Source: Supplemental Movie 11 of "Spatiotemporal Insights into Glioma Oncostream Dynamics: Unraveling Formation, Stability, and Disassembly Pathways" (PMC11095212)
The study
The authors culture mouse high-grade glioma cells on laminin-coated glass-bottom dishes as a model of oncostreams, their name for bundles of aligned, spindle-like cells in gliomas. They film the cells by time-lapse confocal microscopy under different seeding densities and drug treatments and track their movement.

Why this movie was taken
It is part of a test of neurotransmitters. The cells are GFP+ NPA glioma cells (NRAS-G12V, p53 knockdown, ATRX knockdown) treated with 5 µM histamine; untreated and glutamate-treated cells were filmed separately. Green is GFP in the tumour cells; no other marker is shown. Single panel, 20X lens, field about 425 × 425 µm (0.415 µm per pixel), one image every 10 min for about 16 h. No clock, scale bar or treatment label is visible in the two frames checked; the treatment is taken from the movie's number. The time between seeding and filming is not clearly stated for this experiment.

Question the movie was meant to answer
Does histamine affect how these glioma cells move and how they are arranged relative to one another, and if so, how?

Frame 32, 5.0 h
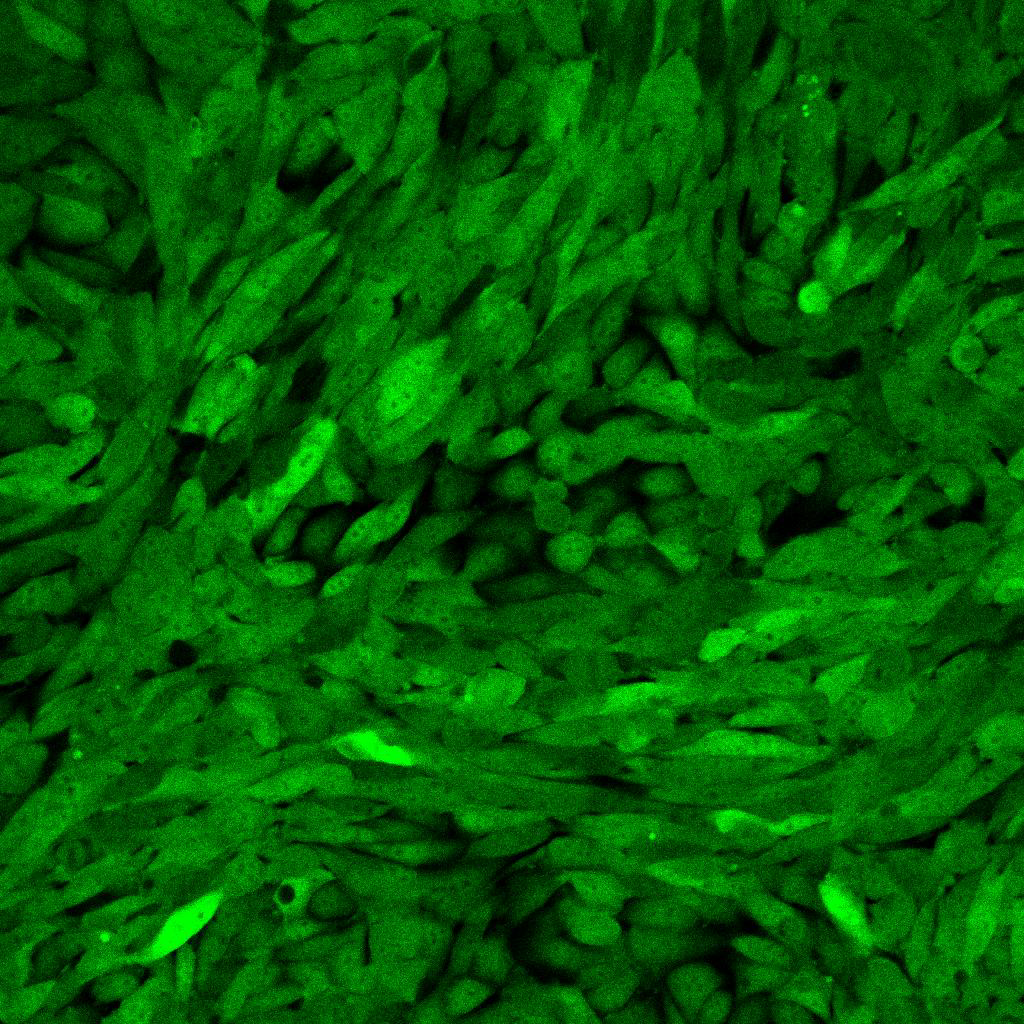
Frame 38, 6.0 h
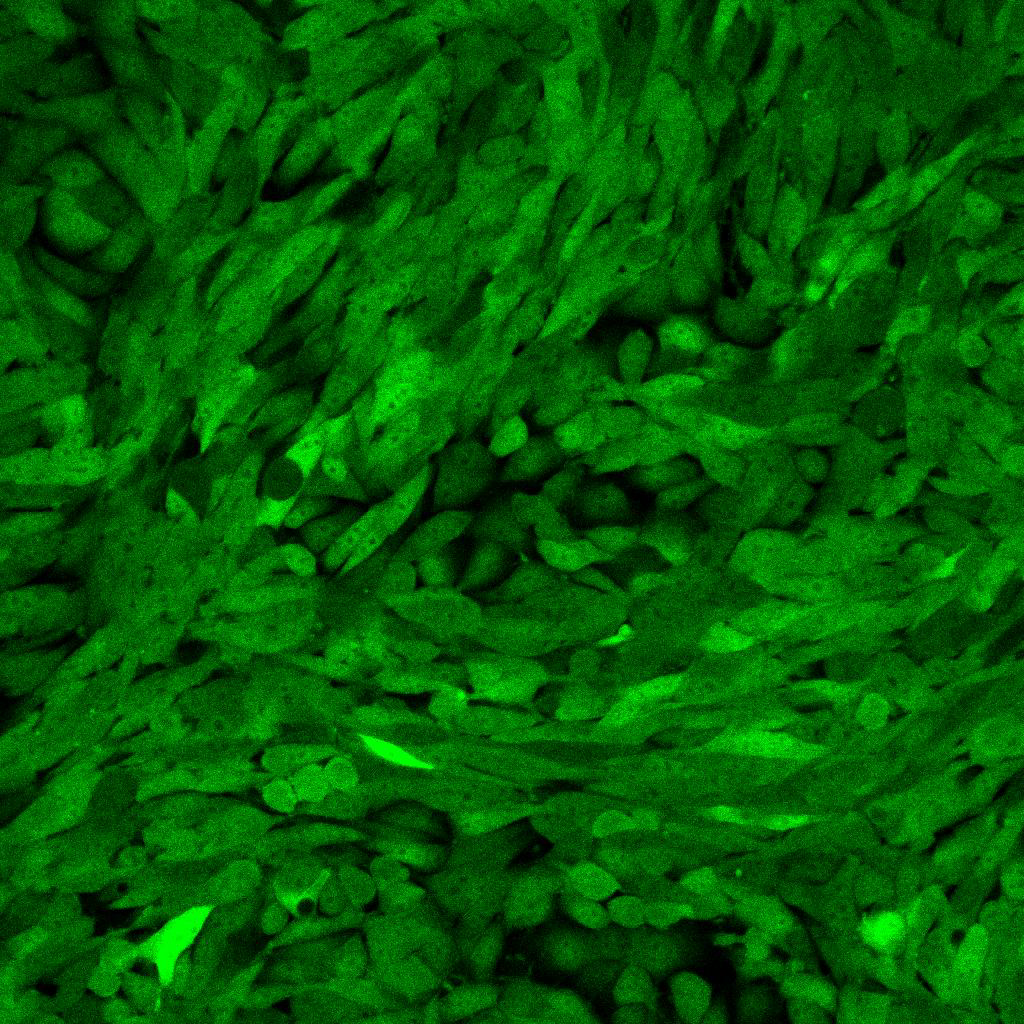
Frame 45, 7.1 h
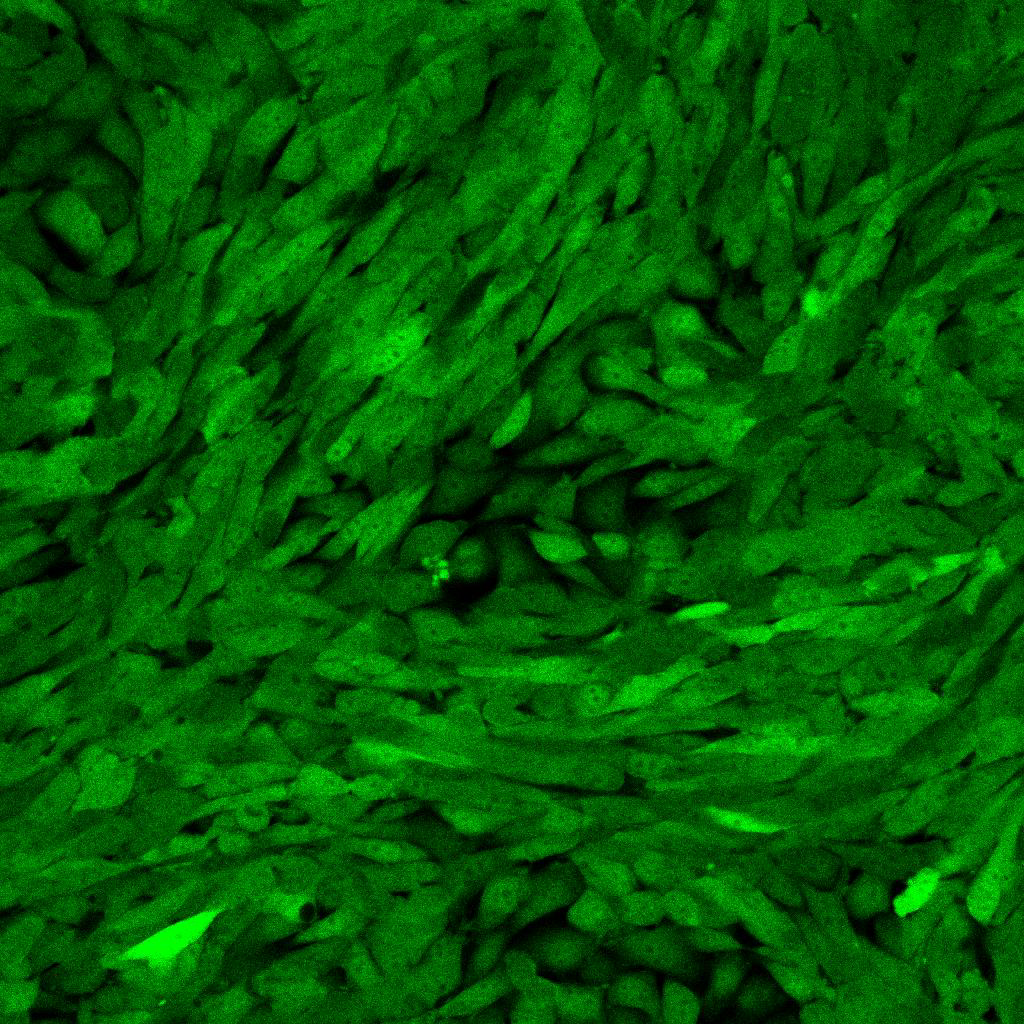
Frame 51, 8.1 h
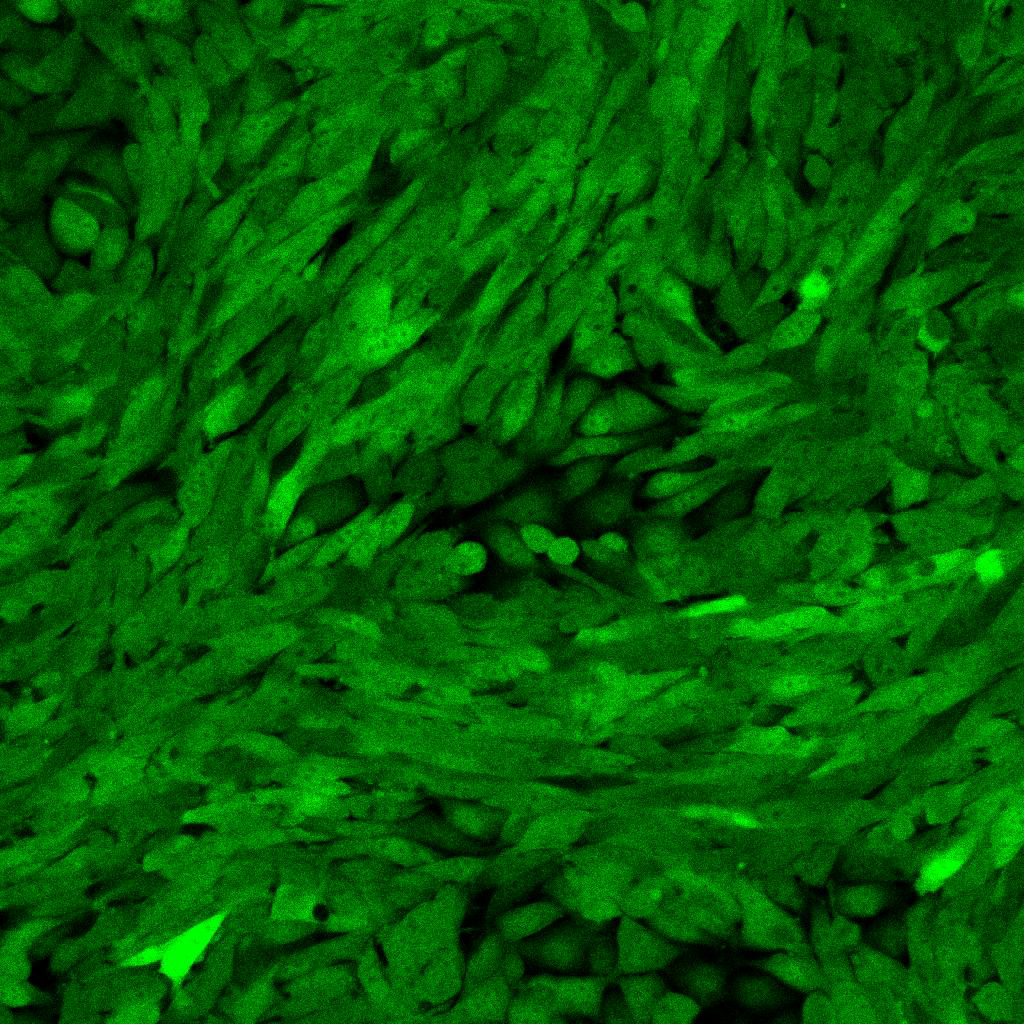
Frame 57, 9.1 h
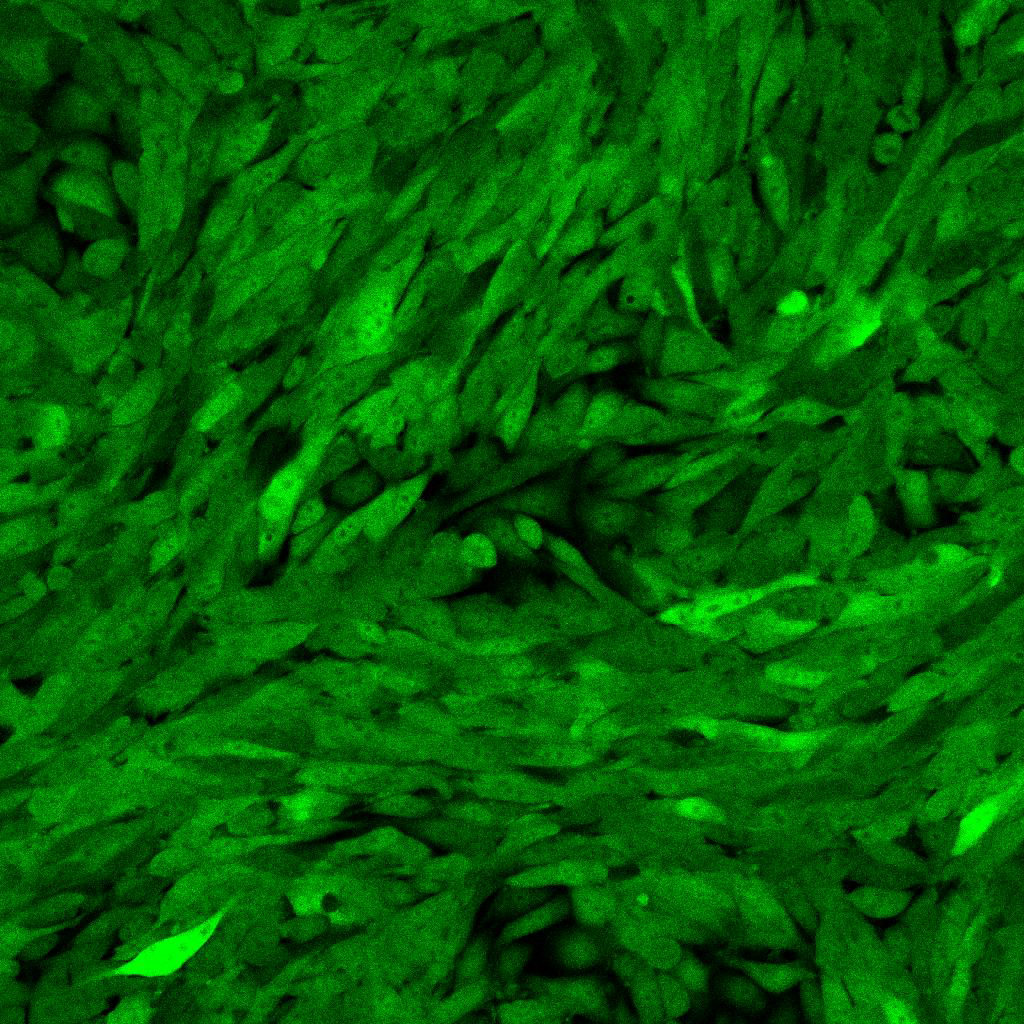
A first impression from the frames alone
A dim cobblestone pocket gains a sharp arched border as elongated cells wrap around it. Seen: the lower loose area is broad and irregular at 4-6 h. By 10-16 h it is a more sharply bounded pocket of dim polygonal cells, with band cells forming its roof and steeply oriented cells at its flank. The cells inside do not become spindles. Inference: this may be a window through an aligned upper layer to lower, flatter or out-of-focus cells, or a stable island of non-aligning cells around an orientation defect. If layered, the oncostream-like sheet could be spreading over a cobblestone layer, which would change the meaning of alignment measured in one plane.

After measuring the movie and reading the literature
Blurred pocket of cells inside a glioma sheet
In one crowded, histamine-treated layer of mouse glioma cells, scattered dim gaps merge into a single sharply outlined pocket of blurred, rounded cells that probably lie outside the imaged plane, while the aligned cells arching around it were already there near the start.

What cannot be settled comes first. There is no z-stack or nuclear label, the pocket is cut by the image edge, and there is one such pocket in one movie. Layering, cell number, defect charge and any effect of histamine are therefore untested.

The change itself is real in part. Under the horizontal stream, scattered dim gaps between cells merge into one compact pocket. With the outline redrawn in 25 frames, fragments fall from about 10 to 2, solidity rises from 0.62 to 0.78 and brightness relative to the surround falls from 0.60 to 0.45. Total dim area does not grow steadily, and an outline drawn at frame 39 shows no clear dimming.

The aligned cells do not newly wrap around it. They already follow its border at frame 9, more than in any of 258 overlapping shifted positions, and do so in 5 of 5 frames tested. Part of that order is the horizontal band itself. Late flow at the border has no net inward part; pocket cells move inward in the middle third.

Why does the pocket look dim? Its cells have bright centres fading into dark halos. Their edges are softer than those of other dark spots in 17 of 17 frames, and softer than brightness-matched places elsewhere in 17 of 17. Dimming a piece of the sheet artificially does not reproduce this; blurring it does. The sheet's own edges stay sharp, so the microscope's focus did not drift overall. The likely reading is that these cells sit outside the imaged plane, perhaps in a low patch. Short cells with convex tops in a single uneven layer remain possible, as does a lifted dome. I first thought the edges softened steadily, but with a redrawn outline the trend is not significant, and frames 3 and 9 are already soft. A texture measure even pointed the other way. I found no clear case of a rim cell crossing over a pocket cell.

None of five other movies shows such a pocket, though three are weak tests. Even in this movie the mid-field pocket lacks the soft edges.

The source paper shows the pocket in Fig 10J at 16 h, unmarked, and the passages found do not discuss it. Fig S5 marks the histamine speed change as not significant. Lower density at defects in glioma cultures and layering at defects in myoblasts are already in print. What remains is one local example, and a caution that one plane may sample an uneven culture.

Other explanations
1. Island of non-aligning cells at an orientation defect (about 40%; compatible with the above). For: ring order above all shifted positions in 5 of 5 frames; the director turns 85-133 degrees along the visible upper half in 16 of 17 frames, 46 in the other; +1/2 would give 90 and +1 180. Against: no closed winding is measurable; the mid-field pocket has no stable charge (0 in 13 of 20 measurements, +/-0.5 in 7).
2. Convex, shorter cells in one layer of uneven thickness (about 25%; a milder height difference). Not separable without z.
3. Dome lifted off the glass, above the plane (about 10%). Blur has no sign; rounded caps argue weakly against, by inference.
4. Whole-field focus drift or display scaling (about 5%). Against: sheet edges do not soften.
5. Local tilt or edge shading (about 5%). Against: bright sheet lies beside the pocket at the same image edge.
6. Low-GFP or dying cells (about 5%). Against: simulated dimming does not widen edges; there is no death marker.
7. Histamine effect: cannot be tested from one treated field; starting density differs between movies.

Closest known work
Nearest: PMC12247727 (preprint, opened by passages). SAME: in vitro glioma cultures, nematic order, persistent defects, lower cell density at cores (11% at -1/2, about 7% at +1/2). DIFFERENT: averages over defects; the passages read describe no bounded, blurred pocket. PMC10019763 (opened by passages): C2C12 myoblasts. SAME: a nematic sheet becomes layered at stationary +1/2 defects (14 of 15). DIFFERENT: proven crisscross layers with one migrating over the other; neither is shown here. PMC13287651 (opened by passages): glioblastoma liquid-crystal order and defects; no pocket in the passages read. PMC7244185, PMC9232499 (not opened): oncostream model and tissue. PMC13469578 (not opened): modelled holes at defects in MDCK layers. LEFT AS NEW: one example of a cell-filled, soft-edged pocket becoming a single sharp patch inside an aligned glioma sheet.

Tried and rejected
Progressive wrapping: rejected, ring order is high from frame 9. My earlier claim that pocket edges widen steadily (5 frames): weakened by 17 frames with a redrawn outline. Border moving inward: none at the rim; late inward flow 30-50 um out (-0.54 +/- 0.20 um/h), but outward there early (0.64 +/- 0.25); pocket interior flows inward in frames 31-63 (-1.86 +/- 0.60 um/h), so pocket cells themselves shift. Fine texture/mean as a blur measure: it came out higher inside the pocket than outside, opposite to blur; set aside because dark borders and a low mean dominate it. Defect charge: unstable for the mid pocket, not measurable for the lower one. The first flow script gave no output. Searches 36 and 37 found nothing on the topic.

